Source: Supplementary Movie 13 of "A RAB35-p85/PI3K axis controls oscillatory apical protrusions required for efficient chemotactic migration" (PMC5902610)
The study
The authors examine how RAB GTPases, in particular RAB35, relate to circular dorsal ruffles (CDRs) and to cell migration. CDRs are transient, ring-shaped, actin-rich protrusions on the upper surface of cells, usually studied after growth factor stimulation.

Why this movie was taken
It is part of an epistasis test placing RAB35 relative to known components of the CDR pathway. The cells are mouse embryonic fibroblasts carrying doxycycline-inducible HA-tagged human RAB35, filmed by phase contrast (no fluorescent marker) without added growth factor. There are eight panels. Top row: no doxycycline (-DOX). Bottom row: doxycycline, to induce RAB35 (+DOX). Columns, left to right: scrambled control siRNA, siPdgfrb (PDGF receptor beta), siRab5 (Rab5a, b and c) and siRac (Rac1). The printed clock runs from 00:00 to 00:59, read as hours:minutes; the methods give one image every 30 s for 1 h. The scale bar is probably 100 µm, as in the matching figure.

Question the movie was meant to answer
Does inducing RAB35 change how often CDRs form, and does silencing Pdgfrb, Rab5 or Rac1 alter this?

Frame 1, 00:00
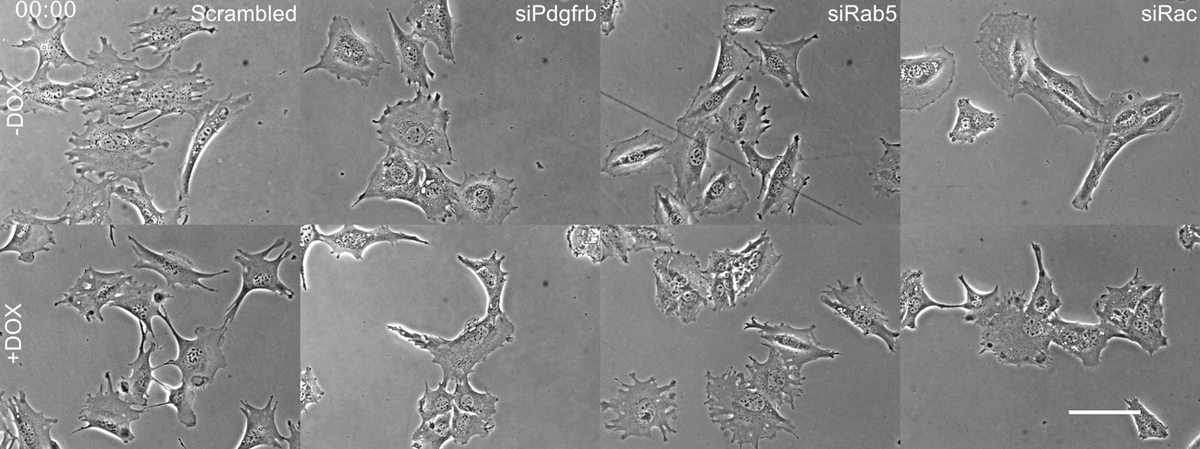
These mouse embryonic fibroblasts spread by pushing actin-filled membrane outward and gripping the substrate through adhesions. In fibroblasts generally, PDGF receptor signalling through PI3K and Rac1 drives branched actin assembly. Rab5-dependent endosomal traffic helps deliver active Rac to the membrane, and part of the dorsal surface can then rise as a closed actin wall, the CDR, which usually contracts and disappears within minutes, often with macropinocytosis. Its actin-rich wall appears dark in phase contrast (PMC4289068). RAB35, a GTPase of the plasma membrane and endosomes, is induced here without added growth factor. If it acts downstream of a silenced component, or independently of it, rings should still form; if it needs that component, they should be lost.

The RAB35-induced control already looks busy at time zero: a large spread cell carries a closed, dark-rimmed dorsal ring about 20 µm long near its lower end, if the bar is 100 µm, and several neighbours carry rounded dark patches near their tips, all good CDR candidates. The uninduced control has one smaller ring, beside the nucleus of its elongated cell. The phase-dense tips of uninduced siPdgfrb cells lie on the free edge and are probably peripheral ruffles or adhesion sites. One frame cannot show turnover, and phase contrast reports neither RAB35 level nor knockdown.

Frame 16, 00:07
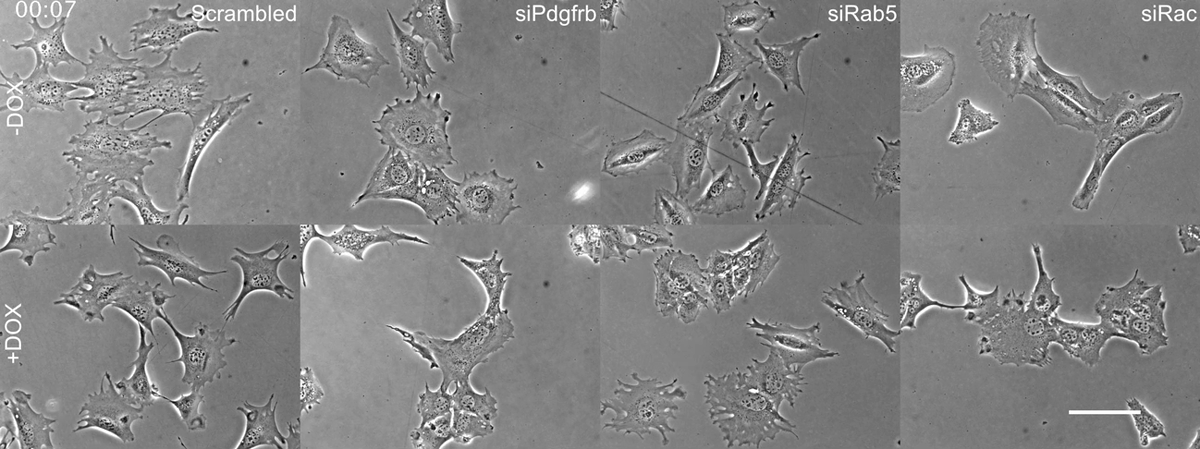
The RAB35-induced fibroblasts are already cycling through CDRs. In the induced control, the dorsal ring on the large spread cell contracts from about 20 µm to a dense point by 00:05, then vanishes, leaving tiny phase-bright vesicles that are probably macropinosomes. Closure over a lamella that stays spread argues against a folded edge. At the right end of the arched cell pair, a dark patch shrinks to a dot by 00:01, a new one forms, and that too closes to a dot by 00:06. The lower-left cell likewise replaces its patch. Re-forming at the same confined site is how CDRs behave in other fibroblasts, where small dorsal areas fire repeatedly (PMC4289068).

Thin processes between neighbouring cells in that panel also let go near 00:06, the retraction half of movement.

In the uninduced control, the elongated cell's small ring is gone by 00:02, and nothing comparable replaces it yet. Rounded dark patches also come and go along the margin of the large induced siRac cell; they may be small CDRs or ruffles, with residual Rac1 possible. The uninduced siRac cells and both siRab5 panels mostly adjust their edges.

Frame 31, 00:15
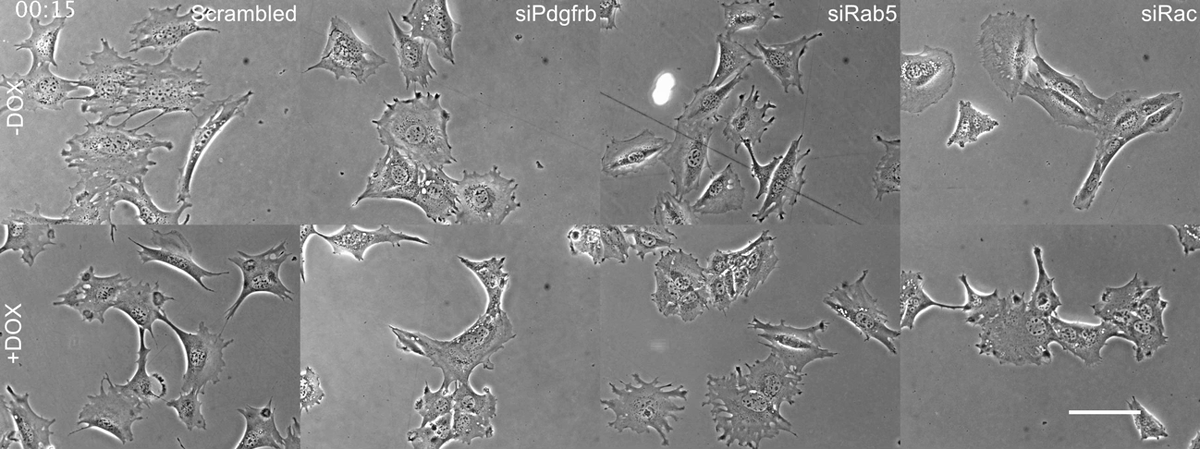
More induced control fibroblasts now switch on CDRs. The star-shaped cell, quiet until now, raises a ring at one corner by 00:08 that tightens by 00:10; another forms beside its nucleus from 00:11, and a third opens near the opposite corner. A neighbouring cell at the bottom edge opens a ring that divides into two smaller ones by 00:14. The lower central cell builds a curved dark wall along its advancing edge by 00:15; there a peripheral ruffle is harder to exclude.

Rings also form with PDGF receptor beta targeted. In the induced siPdgfrb cluster, one cell closes a dorsal ring beside its nucleus between 00:09 and 00:13. Without doxycycline, another siPdgfrb cell sweeps long, thin dark walls across its dorsal surface, so neither induced RAB35 nor full PDGF receptor beta seems essential, though residual receptor may suffice. The corner cell of the induced siPdgfrb panel shows round dark-centred structures, which could be blebs or macropinosomes.

Even the uninduced control makes a small faint ring in its elongated cell at 00:08 to 00:10, leaving bright vesicles. RAB35 therefore probably raises frequency from a low baseline. The siRab5 cells show no clear ring.

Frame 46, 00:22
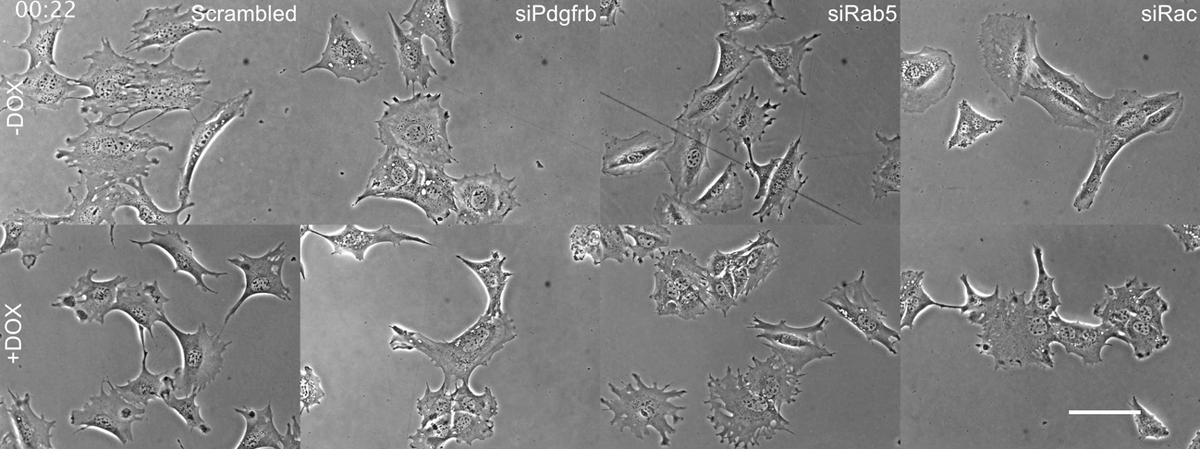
An uninduced siPdgfrb fibroblast now completes a large round of dorsal ruffling: the thin walls that swept its surface thicken, gather into dark bodies by 00:18 to 00:20, and leave large phase-bright vesicles by 00:22. That sequence fits cups closing and taking in fluid, the usual end of a CDR (PMC5481797). Its neighbour near the lower edge raises new wavy walls on two sides of its nucleus by 00:20. If knockdown worked, such rings need little PDGF receptor beta, or other receptors compensate.

In the induced control, the lower-left cell opens a fresh dorsal ring well inside its margin from 00:16, about 14 µm wide by 00:18, then slowly tightening. The star-shaped cell's corner ring pulses between open and dense before fading near 00:22. The lower central cell's curved wall advances with its edge, then breaks near 00:20 into smaller dark-rimmed loops and ridges, which persist at 00:22. An edge ruffle can thus give way to closed loops here.

The large induced siRac cell loses a dark patch from its upper margin by 00:18 while others continue elsewhere on the edge. Both siRab5 panels show only small margin changes.

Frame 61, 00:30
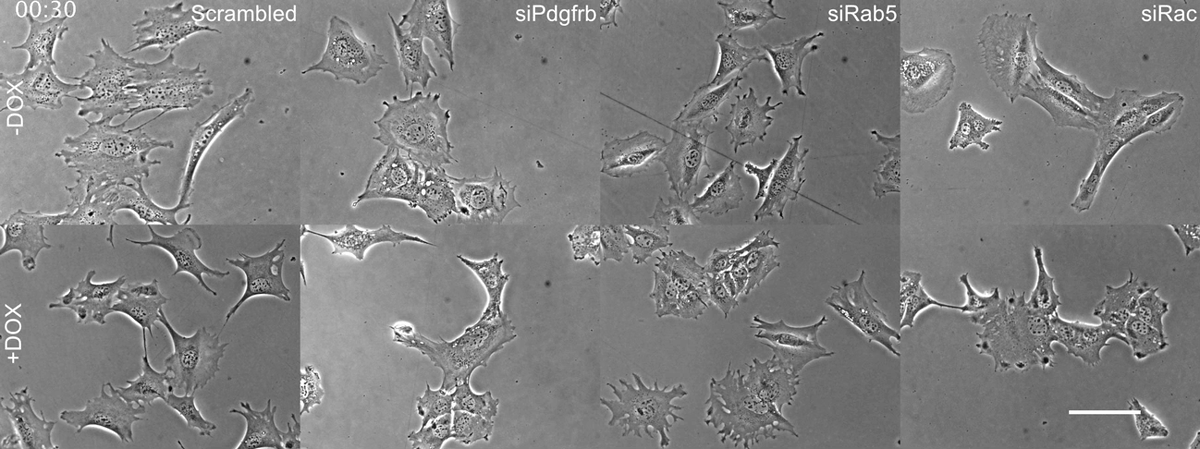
The RAB35-induced control cells bring several CDRs to closure. The lower-left cell's dorsal ring, far from any free edge, tightens to a dense dot by 00:28 and is gone by 00:30, a lifetime near 13 minutes. The star-shaped cell re-forms a dark patch at its corner by 00:24 that shrinks to a dot by 00:26 and vanishes. The lower central cell's loop contracts into two dark bodies by 00:26, then one, and is almost gone by 00:30. Three cells closing rings within minutes is hard to explain by edge folding; contraction of actin walls as their network turns over fits better.

The siPdgfrb cells remain active. In the induced cluster, a thin wall sweeps along one cell's lamella at 00:25 to 00:28. Without doxycycline, the cell near the lower edge gathers one of its two walls into a dark body beside its neighbour. The induced siPdgfrb side process also fans out and folds into a phase-bright lobe, an edge ruffle rather than a CDR.

An uninduced siRab5 cell withdraws a process. The large induced siRac cell keeps making compact dark patches between its marginal spikes, possibly small CDRs. Frequency differs between panels, but few cells are shown.

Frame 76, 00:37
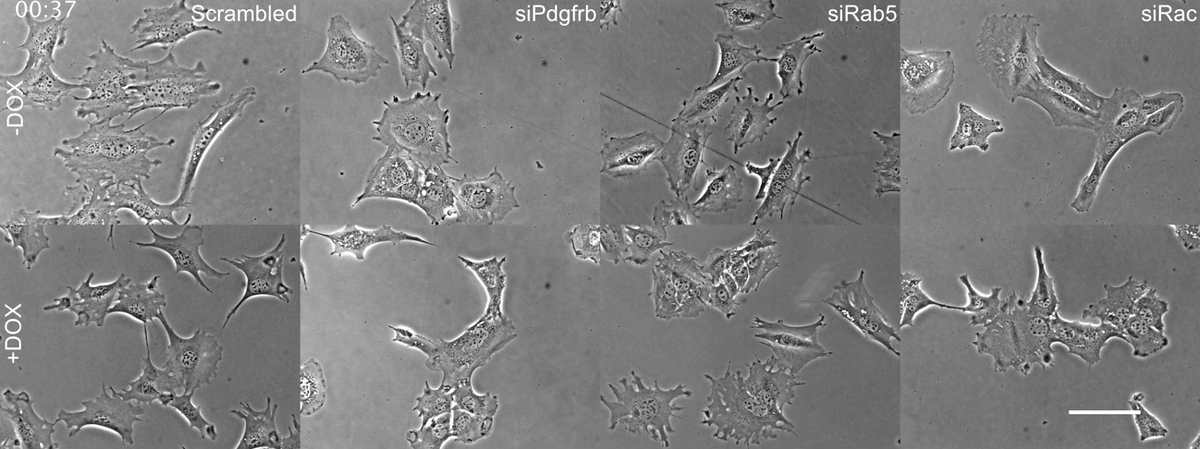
An uninduced siPdgfrb fibroblast completes another CDR cycle. The wavy wall between its nucleus and outer lamella closes into an elongated rim by 00:32, collapses into compact bodies by 00:34 and a phase-bright knot at 00:35, and leaves one round bright vesicle that is still there at 00:37, probably a macropinosome. The lamella stays spread, so whole-cell retraction is unlikely. If knockdown is effective, this cell needs little PDGF receptor beta and no induced RAB35, though residual or other receptors could suffice.

The induced control keeps firing. The star-shaped cell, quiet since about 00:27 apart from a faint patch, opens a ring near an upper corner from 00:35 that is tightening at 00:37, and another at a lower corner. A slender neighbour holds a ring at its tip, and the arched pair carries paired dark patches. In the induced siPdgfrb cluster, a closed, elongated ring forms near one margin by 00:36.

The left-edge cell of that panel begins spreading a broad lamella, so Rac-type protrusion also persists there. The large induced siRac cell forms a small bright-rimmed ring at its margin by 00:36. The siRab5 cells still show mainly edge ruffling.

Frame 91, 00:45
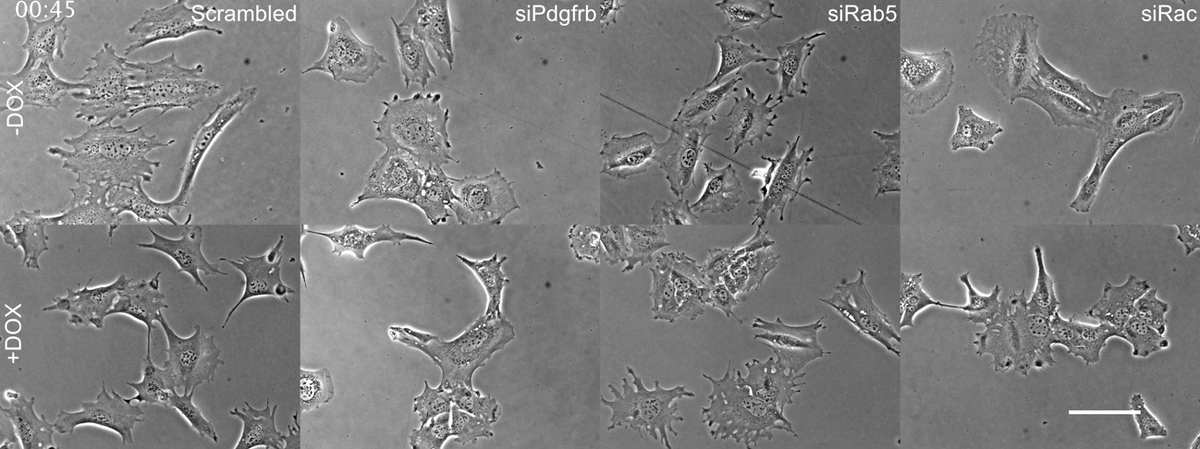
The star-shaped cell in the induced control now works like a pacemaker, firing CDRs at two corners. Its upper ring closes by 00:38, is replaced at 00:39, closes by 00:42 and is replaced again, while the lower corner runs its own cycle, each lasting about three to five minutes. Visible closure and prompt re-formation at the same place fit a patch of membrane that repeatedly builds branched actin and then recovers. The slender neighbour's tip ring also contracts to a dense spot near 00:40 and disappears.

The siPdgfrb cells ruffle with and without RAB35 induction. With induction, the side process pushes thin fans from both flanks by 00:39 that fold into dark ridges by 00:42 to 00:44, and the left-edge cell holds out a wide lamella; both are edge protrusions. Without doxycycline, the upper cell starts a second round, gathering a wall into a dark body by 00:44.

In the induced siRab5 panel, a cell at the top edge thickens its margin into dark ruffles around 00:40 and then draws out a tapered protrusion, without a ring. A small uninduced siRab5 cell becomes phase-bright by 00:45, probably losing adhesion. The uninduced siRac cells barely change.

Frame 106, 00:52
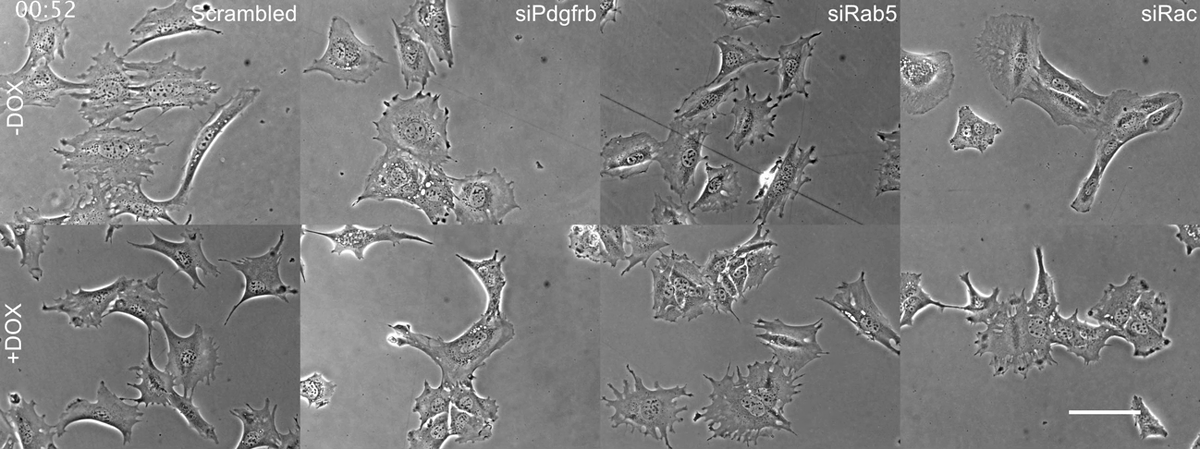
RAB35-induced control cells keep making CDRs. The star-shaped cell closes its upper ring near 00:46, and its lower corner completes two more cycles, ending near 00:48 and 00:51. The cell above it gathers a faint dorsal patch into a dense dark body by 00:51 that is breaking up at 00:52, and the lower central cell carries a rounded dark patch at 00:48 that fades. Activity thus continues across several cells late in the hour, not in one unusual cell.

The uninduced siPdgfrb cell closes its second dorsal wall into a ring by 00:48, which collapses to phase-bright vesicles by 00:50. In the induced siPdgfrb panel, the side process again spreads fans by 00:47 and folds them into lobes, and the left-edge cell folds its broad lamella back and withdraws it, as if protrusion outran adhesion. The corner cell of this panel develops rounded, bright-rimmed structures around 00:49, either blebs or macropinosomes.

The top-edge cell in the induced siRab5 panel holds out a longer tapered protrusion with a dark tip, so its edge can still extend, but I see no clear ring there. The induced siRac cell still ruffles at its margin; the uninduced siRac cells stay nearly still.

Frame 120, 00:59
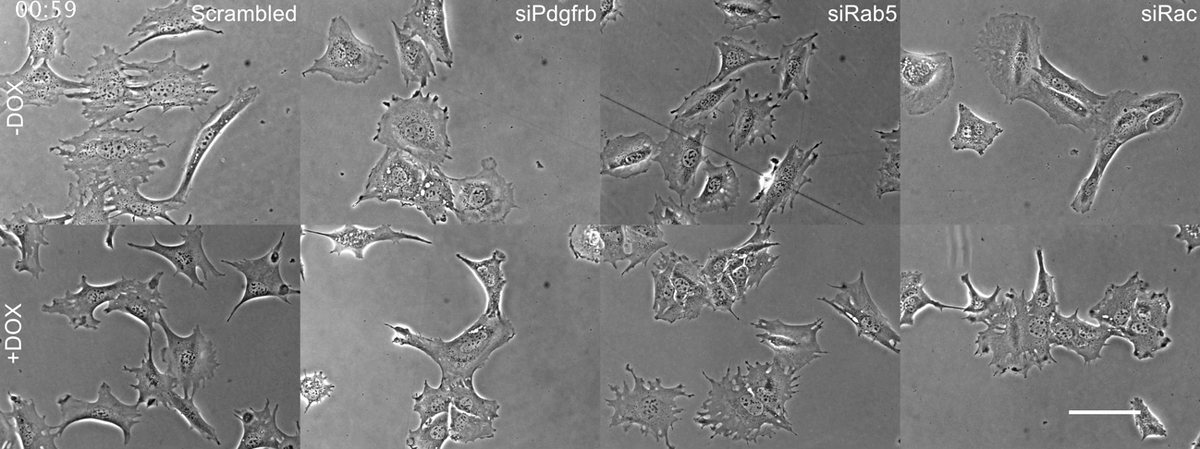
The fibroblasts end the hour with the RAB35-induced control still making CDRs. The star-shaped cell keeps a dark-rimmed ring at its upper corner from 00:54, widening and tightening, while its lower corner closes rings near 00:54 and 00:58 and starts another by 00:59. The bottom-edge cell shapes a ring at 00:53 to 00:56, loses it, and has a new one at 00:59. A process entering that panel from the upper edge also lengthens behind a dark, ruffled tip.

An uninduced siPdgfrb cell raises fresh wavy walls below its nucleus from 00:55 that widen across its lamella by 00:59, while its upper edge pushes out a rounded bulge. Its earlier CDR was therefore no single accident. In the induced siPdgfrb panel, the left-edge cell has withdrawn to spiky margins, and the side process keeps a forked tip whose phase-bright knob shrinks but does not disappear, so firm re-adhesion is not shown.

The top-edge cell of the induced siRab5 panel keeps its tapered protrusion, without a clear ring. The large induced siRac cell now has few compact patches and mainly edge ruffles. These few cells suggest that RAB35 raises CDR frequency; ordering the pathway still needs counts and knockdown checks.

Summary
Fibroblasts move by pushing out branched-actin lamellae, gripping the substrate through adhesions and contracting. From other work, receptor, Rab5 and Rac1 signalling can also raise dorsal membrane into a closed actin wall, the CDR, which shrinks within minutes. Here the RAB35-induced control makes CDRs from first frame to last. A ring about 20 µm long closes between 00:00 and 00:05; the lower-left cell closes one between 00:16 and 00:29; and the star-shaped cell fires repeatedly at its corners from 00:07, resting between about 00:27 and 00:35. The uninduced control makes only a few small rings, in its elongated cell (00:00, about 00:09 and 00:18). Uninduced siPdgfrb cells sweep thin walls that collapse into phase-bright vesicles (00:07 to 00:22, 00:30 to 00:37, 00:42 to 00:50). Induced siPdgfrb cells also close rings (about 00:09 to 00:13 and 00:36 to 00:39), while a side process fans and folds. The large induced siRac cell makes small dark marginal patches, mostly before 00:47. The siRab5 cells mainly ruffle at their edges, and the uninduced siRac cells change least.

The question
The movie fits RAB35 raising CDR frequency. Compact, transient dark patches average about 2.9 at a time in the induced control and 0.25 in the uninduced control, over similar cell area; a companion movie of RAB35-expressing and control cells differs the same way. With Rab5 silenced, induced cells stay near the uninduced level (about 0.3) and show no clear ring, which would fit a need for Rab5. With Pdgfrb silenced, rings still form with and without induction, although this compact-patch count falls to about 0.2 because it misses thin-walled rings, so a requirement is not supported. With Rac1 silenced, induced cells still show about 1.3 patches, nearly all in marginal sites where small CDRs and ruffles look alike. The authors state that the RAB35 and PI3K route requires RAC1; this field alone neither proves nor refutes it. Each panel shows few cells and knockdown is not visible, so pathway order needs blinded counts and knockdown checks.

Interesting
First, the star-shaped induced control cell repeats CDRs at two corners about every three to five minutes after 00:35. Confined dorsal areas fire periodically in other fibroblasts too (PMC4289068), so RAB35 may push membrane into that excitable state. Confidence is high for the repetition, low for the cause. Imaging tagged RAB35 with an actin reporter and a PIP3 sensor would test it.

Second, CDR form differs between panels: the induced control mostly makes small, dark rings near cell tips, whereas uninduced siPdgfrb cells make large thin walls that leave bright, persistent vesicles. RAB35 may favour many small events over fewer, more productive macropinocytic ones, but cell shape and knockdown also differ. Confidence is moderate for the contrast, low for the cause; dextran uptake per ring would test it.

Third, uninduced siRac cells keep nearly the same outline for an hour, with about 30% less image change over five minutes than the uninduced control, whereas induced siRac cells change as much as other groups. Rac1 loss may slow edge turnover and RAB35 may partly restore it, though density or uneven knockdown could explain both. Confidence is low; edge-velocity measurements in isolated cells with Rac1 blots would test it.

